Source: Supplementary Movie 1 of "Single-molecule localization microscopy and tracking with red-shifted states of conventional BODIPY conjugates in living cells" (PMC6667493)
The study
The authors work with conventional BODIPY dyes in living cells. Earlier bulk spectroscopy had shown that two BODIPY molecules that meet can form a ground-state dimer (called DII) that absorbs and emits at redder wavelengths than the monomer. The authors examine fluorescence in this red-shifted channel with a sensitive camera.

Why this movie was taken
It is raw camera data from the basic description of the approach. Living budding yeast (S. cerevisiae) were incubated for about 30 min with BODIPY-C12, a green fluorescent fatty acid analog. They are excited with a high-power 561 nm laser rather than the usual 488 nm, and emission is collected in the red channel (around 595 nm). Single greyscale panel; brighter means more red-channel emission. Recording was at 20 frames per second; the printed clock runs from 0.00 to 25.00 s. A scale bar is drawn without a label (probably 1 µm, as in the related figure). Growth state and dye concentration are not stated for this movie (probably fed cells, about 100 nM).

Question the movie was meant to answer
What does the red-channel signal look like in these cells, and how does it vary in space and over time?

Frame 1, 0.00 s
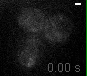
These budding yeast cells are handling a fatty acid analog that should follow the route of natural long-chain fatty acids. In other work, such lipids cross the plasma membrane, are activated to acyl-CoA (largely by Faa1 and Faa4), and are built into phospholipids in the ER or into neutral lipids stored in droplets that bud from it. BODIPY-C12 therefore probably partitions into the plasma membrane, ER and droplets, and little of it should sit free in the cytosol. The 561 nm laser excites the monomer poorly, so the experiment asks where and when two dye molecules pair into the red-shifted DII state. A brief encounter should give a brief, local flash, whereas a lipid store crowded with dye should give a persistent signal.

At the start, two round upper cells about 4.4 µm across and a lower one about 3 µm wide (if the bar is 1 µm) emit only a weak, uneven haze above background. The lower cell holds a somewhat brighter patch near one end, possibly a droplet or other dye-rich membrane. I see no convincing single-molecule spot; the fine grain is mostly camera noise. The haze could combine weakly excited monomer, out-of-focus dimers and autofluorescence, and one frame cannot separate them.

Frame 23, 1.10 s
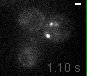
Red-shifted emitters now switch on and off at discrete sites in two of the cells, as expected if BODIPY-C12 forms short-lived DII pairs. In the lower cell, a compact spot shines at the far pole beside the earlier patch from 0.15 to 0.45 s, and a weaker one then wanders a few tenths of a micrometre along the side edge until about 0.9 s. In the right-hand cell, flashes at 0.20 and 0.35 s lie far apart. From 0.55 s, however, an interior region only about 0.7 µm across emits in nearly every exposure, so pairing there is already local rather than random. At 0.95 s a second strong emitter comes on at the cell edge, where a faint spot showed at 0.90 s, and both regions are bright at 1.10 s. The upper-left cell shows only haze.

Compact spots suggest emitters that barely move within a 50 ms exposure. In the interior region the signal changes between compact and broad, up to about 0.9 µm at 0.75 s, and its centre jumps by up to about 0.4 µm between exposures. A pair moving within a small compartment, or several pairs taking turns, would do this. Each loss of signal could mean pair separation, bleaching or movement out of focus. The dye's location cannot be assigned without an organelle marker, and brightness alone does not prove that a spot is a single dimer.

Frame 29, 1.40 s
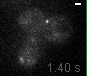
Red-shifted pairs in the right-hand cell are turning over within a few camera exposures, while new ones light up elsewhere, as expected if each DII pair is brief and the monomer pool keeps supplying more. The edge emitter stays bright through 1.15 s, shifting little, then is gone at 1.20 s. Such a sharp loss fits one pair separating or bleaching better than a dye-filled droplet slowly dimming, though a move out of focus is also possible. The interior signal is double at 1.10 s, then gathers into one emitter about 0.5 µm further into the cell by 1.20 s and nearly vanishes by 1.25 s. This could be a pair diffusing in membrane or on a moving droplet, or a second pair lighting up beside the first.

After a dim pause, a compact spot appears at 1.40 s on the right-hand cell's edge, facing the upper-left cell. It lies about 0.4 µm outside the upper-left cell's own outline, so the right-hand cell is the likelier host. Two weaker spots appear in the lower cell, at its side edge and inside its far end. Neither repeats an earlier position closely (the nearest earlier flash is about 0.5 µm away), so they point to several pairing places in that cell rather than one dye-rich site.

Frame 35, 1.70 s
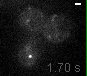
One red-shifted emitter in the lower cell now outlasts the brief flashes seen before, so BODIPY-C12 can apparently hold the DII state for several exposures. The weaker inner spot of 1.40 s brightens sharply by 1.45 s and stays bright to 1.70 s. It shifts roughly 0.7 µm toward the cell interior by 1.60 s, with the largest step, about 0.4 µm, between 1.50 and 1.55 s, then barely moves. This slowing could mean that a pair diffusing in membrane such as the ER became trapped, perhaps at a droplet. A small droplet carrying the dye could move and pause too, or successive pairs could light up nearby.

Its neighbour at the cell edge blurs, sharpens at 1.50 s, fades at 1.55 s and is gone by 1.60 s, while the emitter between the upper cells vanishes by 1.45 s. Thus lifetimes differ widely even within one cell. The right-hand cell keeps a weak, nearly fixed spot at its edge from 1.50 s, within about 0.2 µm of the strong emitter lost at 1.20 s. Dye may be held at that stretch of edge, or a pair there may have come back dimmer. The upper-left cell shows faint spots at 1.70 s, too weak to call.

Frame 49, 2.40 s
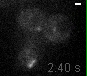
All three cells now form red-shifted BODIPY-C12 pairs, and the emitters differ in mobility as well as lifetime. The long-lived emitter in the lower cell is still compact at 1.80 s, having shifted about 0.2 µm, but is gone by 1.95 s, so it lasted roughly 0.4 s. The right-hand cell's fixed edge spot persists to 1.95 s and fades by 2.05 s, which weakens the idea of a permanently dye-rich store there.

The lower cell lights a new site nearer its far end at 2.05 s. Signal there turns diffuse, then forms a streak about 1.2 µm long by 2.40 s. One pair covering that distance in a 50 ms exposure would be too fast for the slow yeast plasma membrane but conceivable in ER. The streak's two brighter ends also fit two pairs on one membrane.

The upper-left cell, previously doubtful, shows an elongated flash at 2.15 s and two compact spots at 2.30 s, both gone by 2.40 s.

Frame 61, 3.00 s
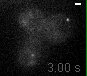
BODIPY-C12 pairs keep forming and disappearing, and two cells now reuse sites on their edges. In the right-hand cell, a compact emitter at the outer edge shines from 2.50 to 2.60 s, is dark to 2.90 s, then returns at 2.95 s within about 0.1 µm of the same place, about as bright as before. One pair could be blinking, or new pairs may be forming at a favoured spot, perhaps in plasma membrane or cortical ER. A weaker emitter about 1.2 µm further along that edge appears at 2.90 s. In the upper-left cell, a diffuse patch sits on the edge facing the other two cells until 2.60 s, and a sharp, bright emitter flashes within about 0.3 µm of it for the single exposure at 2.85 s.

The right-hand cell also produces a large burst at 2.50 s, about 0.9 µm across and gone by the next exposure. Such a brief, broad flash suggests several emitters at once or a rapidly moving one, and argues against a stationary, dye-filled droplet.

In the lower cell, only the polar end of the streak remains at 2.50 s, fading to haze by 2.70 s; this fits two pairs, or one that moved and stopped. A fresh pair probably lights deeper inside at 3.00 s.

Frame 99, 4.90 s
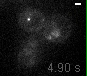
One BODIPY-C12 emitter on the right-hand cell's outer edge now stays on for about 1.3 s, the longest steady signal so far. It is present in every exposure from 2.95 to 4.20 s, moves by no more than a few hundredths of a micrometre, keeps roughly the same brightness apart from one brief dip, and is gone at 4.25 s. Steady light followed by abrupt loss is what one held pair separating or bleaching would give; a succession of pairs would be expected to fluctuate more, although it is not excluded. Nearly immobile membrane, such as plasma membrane, or a tethered droplet could hold a pair that still. In other work the yeast plasma membrane is highly ordered and proteins diffuse very slowly in it (PMC7182430).

A second site about 1.2 µm along the same edge behaves differently: it lights at 3.25 to 3.30 s and again from 4.00 to 4.50 s, dimmer and fluctuating. A spot on the right-hand cell's edge facing its neighbour holds still from 3.95 to 4.30 s, while the lower cell's bright flashes of 3.10 to 3.35 s are gone by 3.65 s.

At 4.90 s, the upper-left cell shows a sharp, bright emitter while the right-hand cell shows a diffuse patch over 1 µm wide beside a short arc. Because both share one exposure, the patch is not general focus loss; it probably reflects fast-moving, out-of-focus or multiple emitters.

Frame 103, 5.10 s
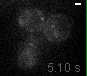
Side by side in the upper-left cell, one BODIPY-C12 emitter ends while another persists, so red-shifted emission depends on the individual pair rather than the whole cell. The bright emitter holds its position at 4.90 and 4.95 s, then is almost gone by 5.00 s. That abrupt loss fits one pair separating or bleaching, though a move out of focus is possible. Meanwhile a faint spot at the edge facing the right-hand cell brightens by 4.95 s and stays until 5.10 s. It wavers by only about 0.2 µm with no steady direction, suggesting a pair held in cortical membrane or on a tethered droplet. It lies about 1.7 µm from the spot that was active at 3.95 to 4.30 s on the neighbour's edge, so it is a separate site in a different cell.

In the right-hand cell, the broad patch fades over about 0.2 s without travelling away, which favours defocused or confined emitters over one crossing freely. The neighbouring arc shifts a few tenths of a micrometre between exposures before vanishing by 5.05 s, so a mobile pair or successive pairs are plausible. The lower cell shows only a faint smear at 5.10 s.

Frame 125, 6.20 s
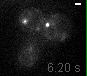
BODIPY-C12 pairs keep returning to one site on the upper-left cell's edge, facing the right-hand cell. The emitter there lasts from 4.95 to 5.40 s, is dark at 5.45 s, flashes within about 0.1 µm of the same place at 5.65 s and is dark again by 5.85 s. A single held pair that blinks or leaves focus would look the same as successive pairs, but either way the dye seems confined, probably in cortical membrane or a tethered droplet.

The right-hand cell relights edge places used before. A compact spot at 5.30 to 5.40 s lies about 0.3 µm from its early edge emitter, and at 5.45 to 5.60 s the second outer-edge site of 3.25 and 4.00 s glows again. A diffuse interior patch at 5.45 s is followed by a one-exposure flash almost at the same spot at 5.85 s. Weak signal also lingers in the lower cell's inner end from about 5.80 s.

Two strong emitters then arise. The upper-left cell's appears at 5.90 s, deeper in the cell than its edge spots, and stays within about 0.3 µm to 6.20 s while broadening and sharpening, suggesting confined motion or several emitters. The right-hand cell's, on the side facing its neighbour, is absent at 6.15 s and saturated at 6.20 s. That sudden onset could reflect several pairs, or one well in focus, rather than gradual dye accumulation.

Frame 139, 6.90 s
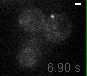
Both strong emitters are lost between 6.40 and 6.45 s, so even the brightest red-shifted BODIPY-C12 signals here are transient, which argues against lasting, dye-packed droplets. The right-hand cell's emitter stays compact and in place until then. The upper-left cell's dims and broadens at 6.30 s, slides about 0.5 µm further into the cell by 6.40 s, and disappears. The slide fits a pair moving in an internal membrane or on a droplet. Pair separation, bleaching or movement out of focus could explain each loss, and the shared timing may be chance. A faint remnant near the right-hand emitter at 6.45 s could be a surviving or new pair, so several emitters may have shared the site.

Meanwhile, a diffuse patch at the right-hand cell's lower edge sharpens into a small spot at 6.45 s, just as the others vanish, then disappears by 6.55 s. That spot makes general focus loss unlikely.

For about a quarter of a second around 6.65 s, all three cells show only haze, probably monomer, defocused dimers and autofluorescence. Pairing has not stopped: at 6.90 s, a compact emitter absent at 6.80 s lights the right-hand cell's upper edge, while the upper-left cell's outer edge shows only weak signal.

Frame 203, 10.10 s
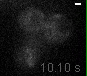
The right-hand cell now gives the brightest compact BODIPY-C12 signal so far. The upper-edge emitter that appeared at 6.90 s saturates by 6.95 s, holds within about 0.1 µm, and is lost after 7.15 s. Its steep rise suggests several pairs at one place, or one well in focus, rather than slow dye accumulation. A second edge site, at the lower outer side, is then lit for about a second, from 7.65 to 8.75 s. It is compact and bright until about 8.4 s, then spreads into a dim patch about 1 µm wide before fading, as if the source moved out of focus or several pairs succeeded it. A strong emitter also crosses the lower edge between 9.25 and 9.50 s, shifting about 0.6 µm.

In the upper-left cell, a very bright emitter travels at 9.70 to 10.00 s. It covers roughly 2 µm in 0.3 s, not straight across but along a curved internal line that is already visible when the exposures so far are averaged, then curls back on the outer side. That same average shows a rim around each upper cell. In yeast, ER lies around the nucleus and beneath the plasma membrane (PMC8562846), so the curved line could be perinuclear ER or another internal membrane, and a pair or a droplet guided by it could move this way.

The lower cell shows only a faint polar band by 10.10 s. Pairing this strong after 10 s of illumination means monomer is still available.

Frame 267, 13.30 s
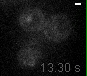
BODIPY-C12 still forms compact red-shifted pairs after 13 s of illumination, mainly on the edges of the two upper cells, and no single edge dominates. The upper-left cell's outer edge holds a bright emitter from 10.45 to 10.60 s and a weaker one within about 0.1 µm at 11.05 to 11.10 s. The edge of that cell facing its neighbour then carries a faint, nearly fixed spot for about 0.4 s from 11.40 s. In the right-hand cell, a lower-edge emitter lasts from 10.55 to 10.85 s and leaves a faint remnant at the same place until 11.15 s, while a brighter one flashes on the outer edge at 10.70 to 10.75 s. Another lower-edge spot, about 0.7 µm from the first, appears for two exposures from 12.75 s. These short, separate appearances fit pairs held in cortical membrane or tethered droplets, but they cannot show whether a particular spot is favoured.

Weak signals at 12.30 to 12.45 s and a diffuse patch at 13.30 s lie on the upper-left cell's curved internal line, so pairs form on internal membrane too. The lower cell's band of 10.10 s has weakened by 11.15 s, leaving faint polar signal. A quarter-second lull from 13.05 s, with no clear spot in any cell, passes by itself.

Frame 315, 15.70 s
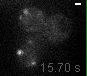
The lower cell now has its most persistent pairing site so far, at its outer side edge, so BODIPY-C12 appears to be held there for about 1.8 s. The site lights at 13.90 s, is dark at 14.10 s, flares for one exposure at 14.20 s, and from then on glows in every exposure but one (15.05 s). It is dim until about 15.6 s, then brightens roughly threefold within 0.1 s. Throughout, it stays within about 0.1 µm but is about 0.7 µm wide, against about 0.4 µm for the sharpest emitters. A fixed source lying slightly out of focus, such as a tethered droplet or a patch of cortical membrane that pairs dye repeatedly, would look like this.

The upper-left cell produces a strong, broad signal from 14.55 s on its curved internal line. It moves about 0.9 µm to the end of that line nearer the cell's outer side and becomes compact by 14.85 s, so dye again moves along this internal membrane. Its outer-edge spot of 14.10 s recurs at 15.70 s within about 0.1 µm. In the right-hand cell, an emitter in the dimmer lobe, perhaps on the vacuole's membrane, lasts from 14.15 to 14.55 s, and a diffuse patch from 14.95 to 15.35 s shifts only about 0.3 µm. The lower cell's far pole lights compactly from 15.60 s.

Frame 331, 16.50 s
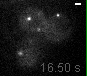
The lower cell keeps BODIPY-C12 red-shifted at its outer side edge in every exposure of this interval, extending signal at this site to about 2.6 s. The source stays within about 0.1 µm, and its brightness fluctuates before halving between 16.35 and 16.50 s. That favours overlapping pairs turning over in a small, anchored dye-rich compartment, perhaps a tethered droplet, though one long-lived pair changing focus is possible. It is the best candidate so far for a lasting store. The same cell's polar emitter is gone by 15.85 s.

In the upper-left cell, an emitter seems to travel rather than simply flash. From the outer edge at 15.90 to 16.05 s, successive positions curve round through 16.15 and 16.30 s, dim at 16.35 s, and continue along the internal line from 16.40 to 16.50 s. They trace part of a circle about 1.9 µm across, a plausible size for a yeast nucleus, so one pair or droplet moving in or on perinuclear ER is possible. The vacuole membrane, or pairs lighting in turn, could do the same. A broad burst elsewhere on that line at 16.20 to 16.25 s is gone by 16.30 s and is a separate event.

The right-hand cell, mostly hazy until 16.35 s, lights an equally sharp spot on its upper edge at 16.50 s, probably one nearly immobile pair.

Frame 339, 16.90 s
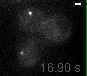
A BODIPY-C12 emitter in the upper-left cell now moves and then stops, as a red-shifted pair diffusing in connected membrane and becoming held would do. It travels about 0.9 µm between 16.50 and 16.75 s, in steps of about 0.2 µm per exposure at first, dimming at 16.70 s, then stays within about 0.2 µm to 16.90 s. Its path follows the curved internal line, and it stops well inside the cell, about 0.8 µm short of the edge. The moving pair is therefore on an internal membrane, probably perinuclear ER or the vacuole surface, rather than trapped at the cell cortex. A droplet sliding on that membrane, or a new pair lighting up after the dim exposure, remains possible.

In the same cell, a weaker emitter on the edge facing the other two cells holds still in every exposure from 16.50 to 16.75 s and is gone by 16.85 s, so mobility is set by local surroundings: edge sites hold dye still while the internal line lets it move.

The lower cell's side-edge signal fades, is absent from 16.70 to 16.85 s, and returns as a sharp spot about 0.35 µm away at 16.90 s. The loss of the broader source weakens the idea of a lasting store there; repeated pairing or blinking at a favoured site fits better. A brief, bright spot also flashes by the dim extension of this cell at 16.60 to 16.65 s. The right-hand cell's upper-edge emitter dims in place by 16.55 s and is gone by 16.65 s.

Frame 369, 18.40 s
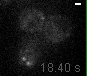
BODIPY-C12 now stays red-shifted at one anchored site on the upper-left cell's edge, on the side facing the other two cells, while most other pairs come and go. The emitter there is present in every exposure from 17.15 to 18.05 s, sharp and brightest early, dimmer after 17.6 s, and gone by 18.15 s, all within about 0.1 µm. It occupies the same place as the still emitter of 16.50 to 16.75 s, so this stretch of edge has been active for about 1.5 s with two short gaps. It lies about 1 µm outside the right-hand cell's outline, so the upper-left cell is its host. Cortical membrane or a tethered droplet there could hold the dye that still. The decline suggests overlapping pairs being lost or one drifting out of focus.

The pair that had stopped inside the upper-left cell jumps back about 0.5 µm along the internal line at 16.95 s and is lost by 17.10 s, so its stop was a pause rather than a lasting attachment. The lower cell's sharp side-edge spot is also gone by then. That cell's polar region lights at 17.10 to 17.35 s, then gives weaker, shifting signal. By 18.40 s it holds two emitters about 1 µm apart, at least two separate sources. Neither matches the side-edge site, so pairing in this cell has moved toward the pole.

The right-hand cell gives only brief, weak signals.

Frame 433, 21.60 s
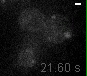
After more than 21 s of illumination, BODIPY-C12 still forms red-shifted pairs, often with one bright emitter at a time. The lower cell's polar emitter brightens by 18.50 s and holds within about 0.1 µm until 18.70 s, then is nearly gone at 18.75 s. A strong emitter on the right-hand cell's edge, facing its neighbour, follows from 19.55 to 19.80 s. The upper-left cell's facing edge then lights from 20.35 to 20.65 s, most strongly to 20.45 s. At 19.45 s only haze and a faint patch in the lower cell's extension show, but this lull lasts only an exposure or two. Moves from cell to cell like these could arise by chance if pairs form independently, so they need not mean coordinated cell activity.

The upper-left cell's facing edge is the most used stretch. A weak emitter appears there repeatedly within about 0.1 µm from 18.20 to 19.20 s, and the brighter ones of 20.35 to 20.65 s and 21.10 to 21.20 s lie about 0.5 µm further along. This fits pairing along a stretch of cortical membrane better than at one fixed point. At 20.00 s the upper cells together hold at least three separate sources, and a patch about 1 µm across lies on the upper-left cell's internal line.

At 21.60 s, the right-hand cell's outer edge shows a broad patch within about 0.4 µm of the site lit at 7.65 to 8.75 s, probably several, confined or defocused emitters. Weak polar signal lingers or recurs in the lower cell.

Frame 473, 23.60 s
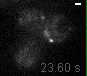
BODIPY-C12 pairing is active in all three cells, with the right-hand cell's edge now busiest along the stretch facing the other two cells. At its lower end, a weak spot holds within about 0.1 µm from 21.95 to 22.60 s. A weak but continuous emitter then sits about 0.8 µm away from 22.95 s, and a brighter one appears between the two from 23.50 s and peaks at 23.60 s. These offsets fit repeated pairing along a stretch of cortical membrane, though a slowly moving droplet or pair is possible. About 1.5 µm up the same edge, a bright emitter lasts from 22.15 to 22.30 s, another flashes for one exposure at 23.20 s, and a dimmer one holds from 23.30 s, spreading into a diffuse patch at 23.60 s. These emitters lie clearly outside the upper-left cell's outline, so the right-hand cell is their host.

The lower cell's pole lights at 22.25 s, is dark by 22.60 s, and then carries a compact emitter in every exposure from 22.75 to 23.20 s, about 0.25 µm away. A second emitter joins about 0.7 µm inward at 23.25 s, and both are gone by 23.60 s. Quiet remains brief: the longest spell without a clear spot in any cell, from 21.80 s, lasts about a quarter of a second, so there is no sign that monomer is running out.

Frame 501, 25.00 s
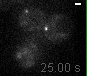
The right-hand cell's edge, where it faces its neighbours, now holds a red-shifted BODIPY-C12 signal in every exposure from 23.75 to 25.00 s while creeping about 0.9 µm along the membrane. It starts bright, fades by 24.40 s, flares at 24.55 s, almost disappears at 24.80 s and is bright again at 25.00 s. The drift follows the cell's rim toward the point where the two upper cells meet and is mostly one-way, at roughly 0.7 µm per second, far slower than the emitter that ran along the upper-left cell's internal line. The signal stays outside the upper-left cell's outline, so the right-hand cell is its host. Pairs turning over in or on a small moving carrier, perhaps a lipid droplet sliding along cortical ER, would fit. One slowly diffusing pair changing focus, or successive pairs along cortical membrane, could look the same.

Pairing elsewhere is briefer. The right-hand cell's lower-edge emitter has lost most of its light by 23.75 s, though a dim remnant stays until about 24.45 s. The lower cell shows a broad, ring-like patch over 1 µm wide at its side edge at 24.25 s, as an emitter well out of focus would, then signals inside at 24.35 s and at its pole at 24.75 s. The upper-left cell relights its facing edge at 24.50 to 24.55 s and the outer end of its internal line at 25.00 s. After 25 s of illumination, dye therefore still pairs in all three cells.

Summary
Living yeast take up BODIPY-C12 as a fatty acid analog, which probably partitions into plasma membrane, ER and lipid droplets. When two dye molecules meet there, they can form the red-shifted DII state that 561 nm light excites efficiently. At 0.00 s the three cell bodies emit only weak haze. From 0.15 s, compact emitters switch on and off, first in the lower and right-hand cells and by about 2.1 s in all three. Of nearly 190 clear events, half last 0.1 s or less and nine in ten last 0.4 s or less. A few persist: a steady emitter on the right-hand cell's outer edge (2.95 to 4.20 s), a broader source at the lower cell's side edge (13.90 to 16.65 s, with short gaps), and a creeping signal on the right-hand cell's edge (23.75 to 25.00 s). Edge emitters mostly hold still, while emitters in the upper-left cell run along a curved internal line (9.70 to 10.00 s and 16.40 to 16.75 s). Quiet spells last about 0.25 s at most. New events appear at 14 to 23 per 2.5 s from start to end, and the haze falls only about a tenth, so pairing continues without obvious exhaustion of monomer.

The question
The movie answers the descriptive question clearly. Red-channel emission is a weak cell-wide haze plus sparse, compact flashes, usually one or two at a time, that appear abruptly and vanish within tens to hundreds of milliseconds. The frames at 0.00, 3.00, 6.90, 16.90 and 25.00 s show this. In space the flashes are not uniform: taken together, they outline the rims of the two upper cells and curved internal lines, and almost none fall in the large round interior of the upper-left cell, probably its vacuole. Losses are often sharp (1.15 to 1.20 s; 4.20 to 4.25 s; 4.95 to 5.00 s), as expected of single emitters. The movie only partly supports the molecular reading. Without a dye-free control, spectra or an organelle marker, it cannot prove that each flash is one DII pair, separate dissociation from bleaching or defocus, or assign a compartment.

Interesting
First, the summed flashes draw membrane-like outlines. Rims and a line about 1.9 µm across inside the upper-left cell match where yeast ER lies, around the nucleus and beneath the plasma membrane (PMC8562846), though vacuole membrane could form part of the internal line. I am fairly sure of the pattern, less sure of the organelle. Imaging with Sec63, vacuole and plasma membrane markers would test it.

Second, mobility depends on place. One emitter moves about 0.9 µm along the internal line (16.50 to 16.75 s) while another on the same cell's edge stays still, and a third creeps about 0.9 µm in 1.25 s along the right-hand cell's rim. Free pairs in ER, pairs held at the cortex and pairs on a sliding droplet could explain the three. I am fairly sure of the contrast. Faster tracking with Sec63 and Erg6 markers, including in strains lacking ER–plasma membrane tethers or droplets, would help.

Third, some edge places light repeatedly, but whether they are truly favoured is open. Once events are confined to the rim, returns to the same place are only slightly more frequent than random placement along it would give, and three cells over 25 s could not reveal a weak preference. The long-lived sites are the better evidence for local retention. Longer recordings with droplet markers would settle it.

